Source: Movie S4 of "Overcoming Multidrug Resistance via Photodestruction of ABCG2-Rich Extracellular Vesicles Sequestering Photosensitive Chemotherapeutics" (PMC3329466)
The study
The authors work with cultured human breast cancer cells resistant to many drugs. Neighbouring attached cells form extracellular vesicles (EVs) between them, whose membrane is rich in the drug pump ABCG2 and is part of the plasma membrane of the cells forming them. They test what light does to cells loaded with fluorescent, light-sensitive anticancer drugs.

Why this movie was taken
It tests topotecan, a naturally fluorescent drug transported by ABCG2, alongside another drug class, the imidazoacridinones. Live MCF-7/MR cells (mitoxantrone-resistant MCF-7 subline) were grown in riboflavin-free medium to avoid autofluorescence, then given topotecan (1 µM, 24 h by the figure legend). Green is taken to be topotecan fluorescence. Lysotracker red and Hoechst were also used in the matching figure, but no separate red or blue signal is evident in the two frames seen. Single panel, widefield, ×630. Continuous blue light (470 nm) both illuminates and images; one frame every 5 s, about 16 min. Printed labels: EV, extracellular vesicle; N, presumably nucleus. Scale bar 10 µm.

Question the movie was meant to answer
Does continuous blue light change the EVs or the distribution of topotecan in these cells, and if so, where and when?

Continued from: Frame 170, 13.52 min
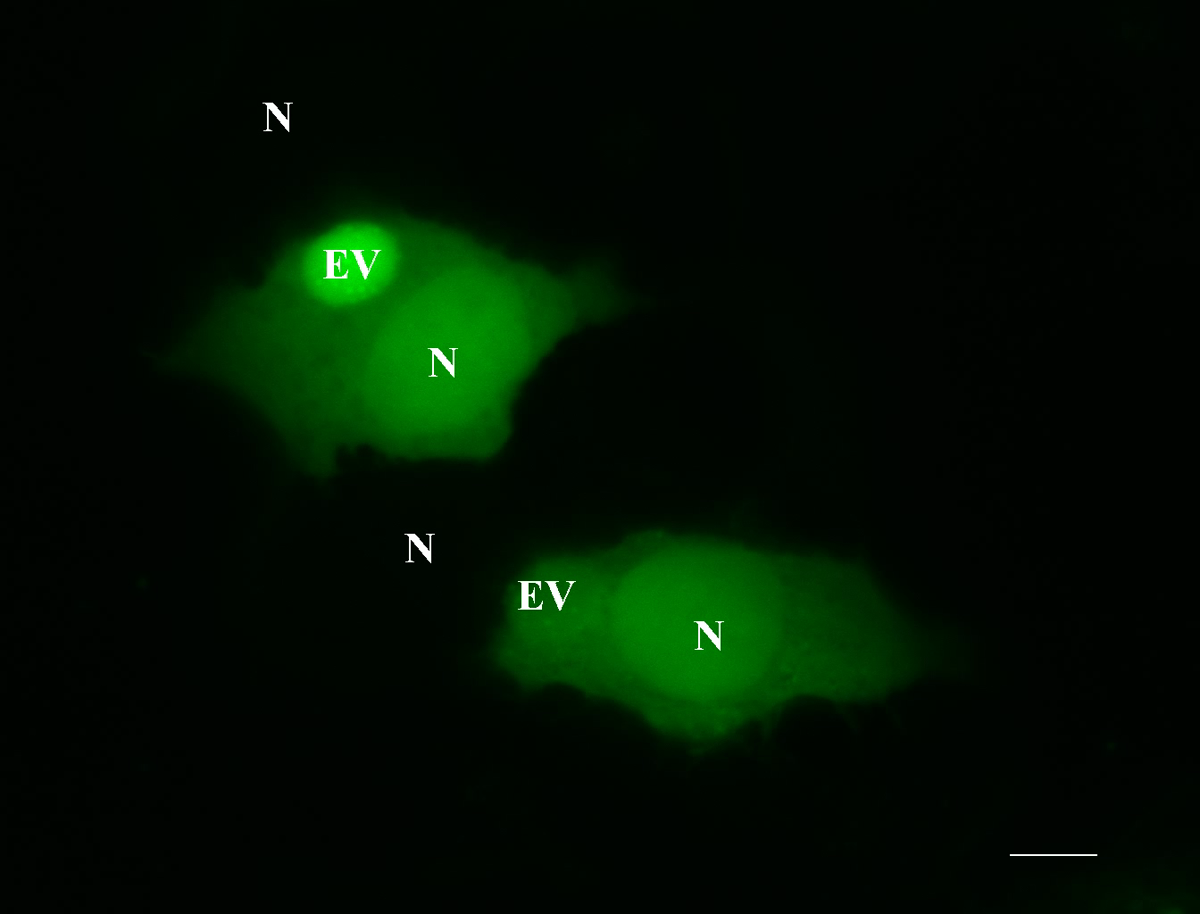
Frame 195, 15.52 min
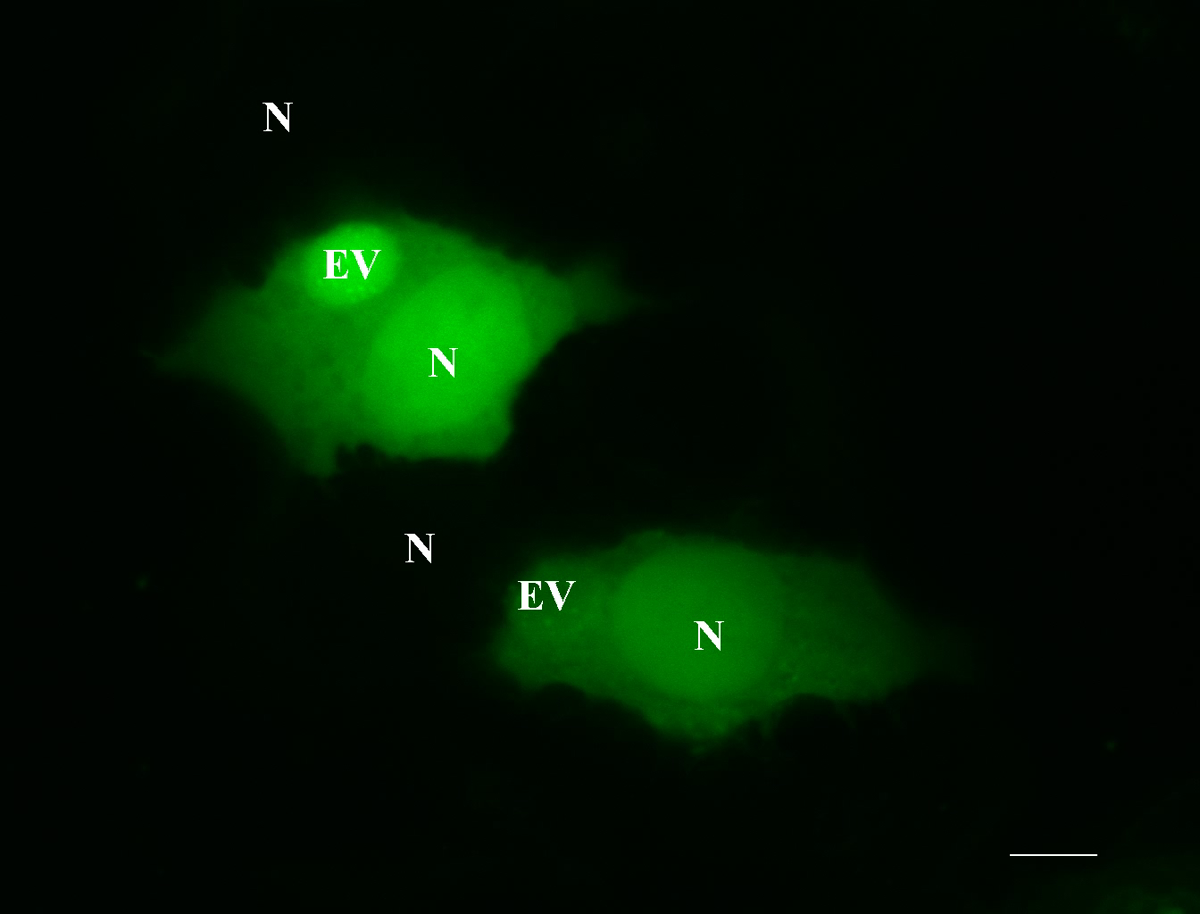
The upper EV keeps discharging topotecan into its cell, and the difference between them shrinks faster late in this interval. The EV falls from about 2.4 to 1.8 times the brightness of its cytoplasm, and the nucleus now nearly reaches the EV. Until about 14.4 minutes the EV's relative excess over the cytoplasm shrinks by about a fifth each minute, then by nearly a third. A fixed leak would not be expected to speed up, so the lesion may be widening as membrane oxidation continues.

The accelerating brightness of the cell is weaker evidence. Frames appear scaled to the brightest structure, and from about 14.5 minutes the dim field and the lower cell also brighten, as they would if the EV were dimming under a rising display gain. Against a dim patch at the field's edge, the upper nucleus shows no clear net gain while the EV loses roughly a third. Fresh drug may thus be offset by bleaching or efflux. The lower cell keeps losing ground to the upper one: its nucleus is now about 60% as bright.

The redistribution has carried topotecan to the compartment holding its target, topoisomerase I, although the movie shows neither DNA damage nor death. Both cells keep their outlines, and the labelled cells across the EVs show no clear filling, so the failure stays one-sided.

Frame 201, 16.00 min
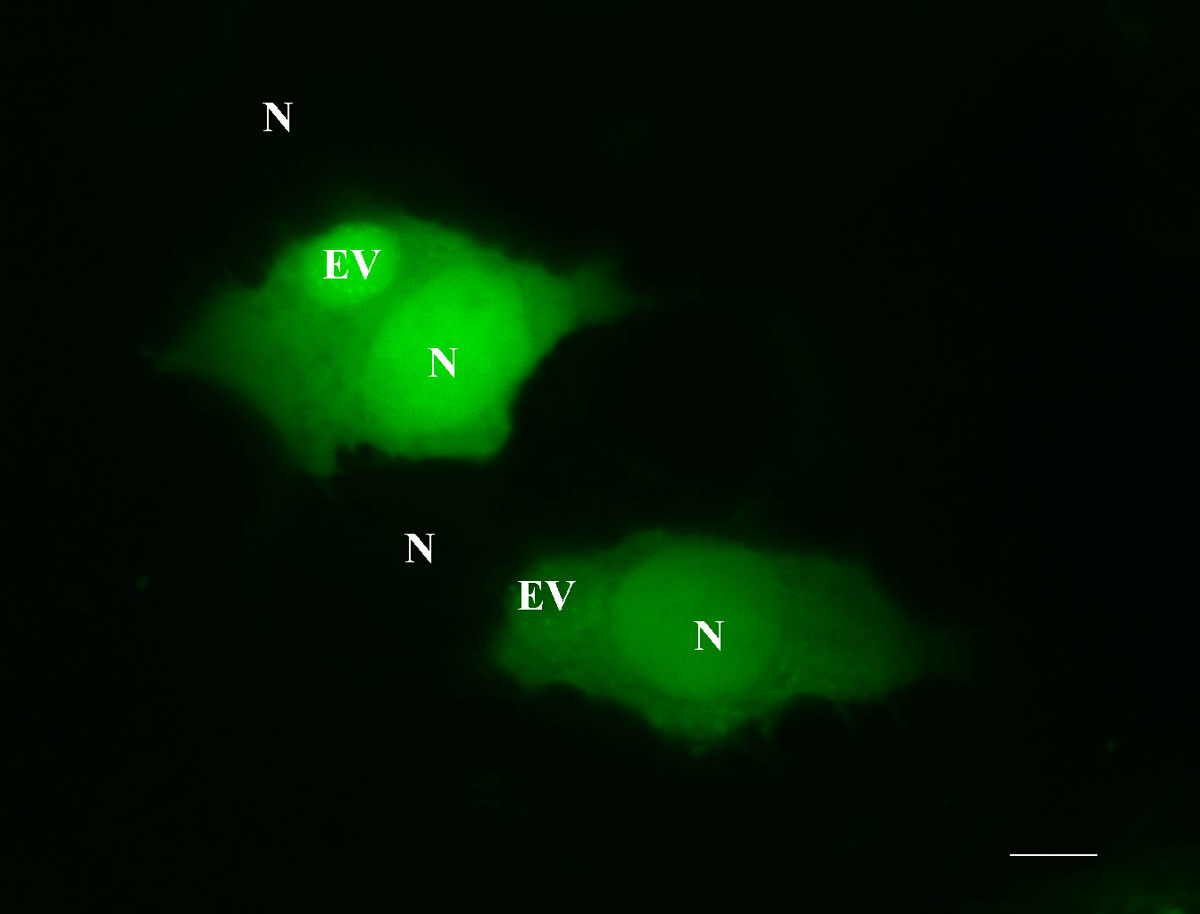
The upper EV continues to lose its topotecan gradient to its cell. Over this half minute the nucleus and cytoplasm come closer to the EV, and the nucleus now about matches it. The EV does not itself look dimmer and the whole field brightens slightly, as expected if the display is following a fading EV, so the shrinking contrast is the evidence for discharge. The EV stays rounded, and bright specks still line its rim, probably membrane folds or drug held near the membrane. Discharge is incomplete after about six minutes: the EV is still about 1.6 times as bright as the cytoplasm beside it, a contrast the lower EV reached about two minutes after its leak began.

The lower cell brightens slightly along with the field, which gives no sign of new drug entering it. The cells across both EVs still show no clear filling.

Under continuous blue light, then, both EVs released topotecan into one bordering cell and its nucleus, after a delay of many minutes. That delay fits cumulative photodamage, but without a dark control the movie alone cannot prove that light caused it.

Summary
Drug-resistant breast cancer cells share sealed lumens with their neighbours. Earlier work showed that ABCG2 loads topotecan into these EVs (PMC3025911). Here, two EVs held concentrated topotecan while cytoplasm and nuclei stayed nearly dark. Faint intracellular puncta lost most of their signal within two minutes, probably by bleaching, but both EVs kept their cargo and rounded shape for over seven minutes of blue light.

At 7.2 to 7.4 minutes the lower EV began leaking into one bordering cell; drug spread from the EV through cytoplasm and nucleus, and the cell's filling levelled off by about 9 to 9.6 minutes. The upper EV began leaking into one cell at about 9.7 minutes, more slowly, and was still discharging at 16 minutes. In both cells the nucleus settled at about 1.6 times the cytoplasm. The lower cell then lost signal as a whole, probably through bleaching, efflux or both. Both EVs stayed rounded, and the labelled cells across them showed no clear filling. Frames appear scaled to the brightest EV, so ratios within a frame are safer than absolute brightness. Cumulative oxidative damage to the EV membrane is the likeliest cause, but it was not measured.

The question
Yes: during continuous blue light, both EVs lost their topotecan barrier, and drug moved into one bordering cell each, including the nucleus. The movie answers where and when clearly, but causation only partly. At 0.00 and 4.00 minutes, both EVs are loaded beside dark cells. At 9.92 minutes, the lower cell is filled and the upper one faintly so; by 16.00 minutes, the upper cell's nucleus matches its EV. The delay fits accumulating photodamage, and EVs loaded with another drug, C-1371, also release it only after minutes of blue light in the study's other movies. However, without unlit or reduced-light controls, this movie cannot prove that light caused the leak, and it shows neither reactive oxygen nor cell death.

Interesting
1. Each EV leaked into only one labelled neighbour. This is not a general rule: with C-1371, cells on both sides of an EV fill. One cell's membrane may be weaker, perhaps through differing lipids or antioxidants, or an early leak may spare the other side by lowering the cargo. The pattern is clear, but in only two EVs. Lipid-peroxidation and ABCG2 reporters in many EVs could test this.

2. The filled cells kept sharp outlines and much of their drug although their EV-facing membrane leaked, and they did not visibly bleb as C-1371 cells do. Damage may be confined to membrane touching concentrated drug. Confidence is moderate, because drug escaping into medium would be invisible. A membrane-impermeant dye added outside, with ABCG2 inhibited in parallel, could separate outer leakage from pumping.

3. The lower EV discharged several times faster than the upper one, whose contrast over its cell fell more steeply after about 14.4 minutes. Lesions may differ in size and widen with continued oxidation. Confidence is high for the difference but low to moderate for the late speeding, because dequenching and display scaling distort brightness. Stopping the light mid-leak, with fixed-gain lifetime imaging and antioxidants, would test this.

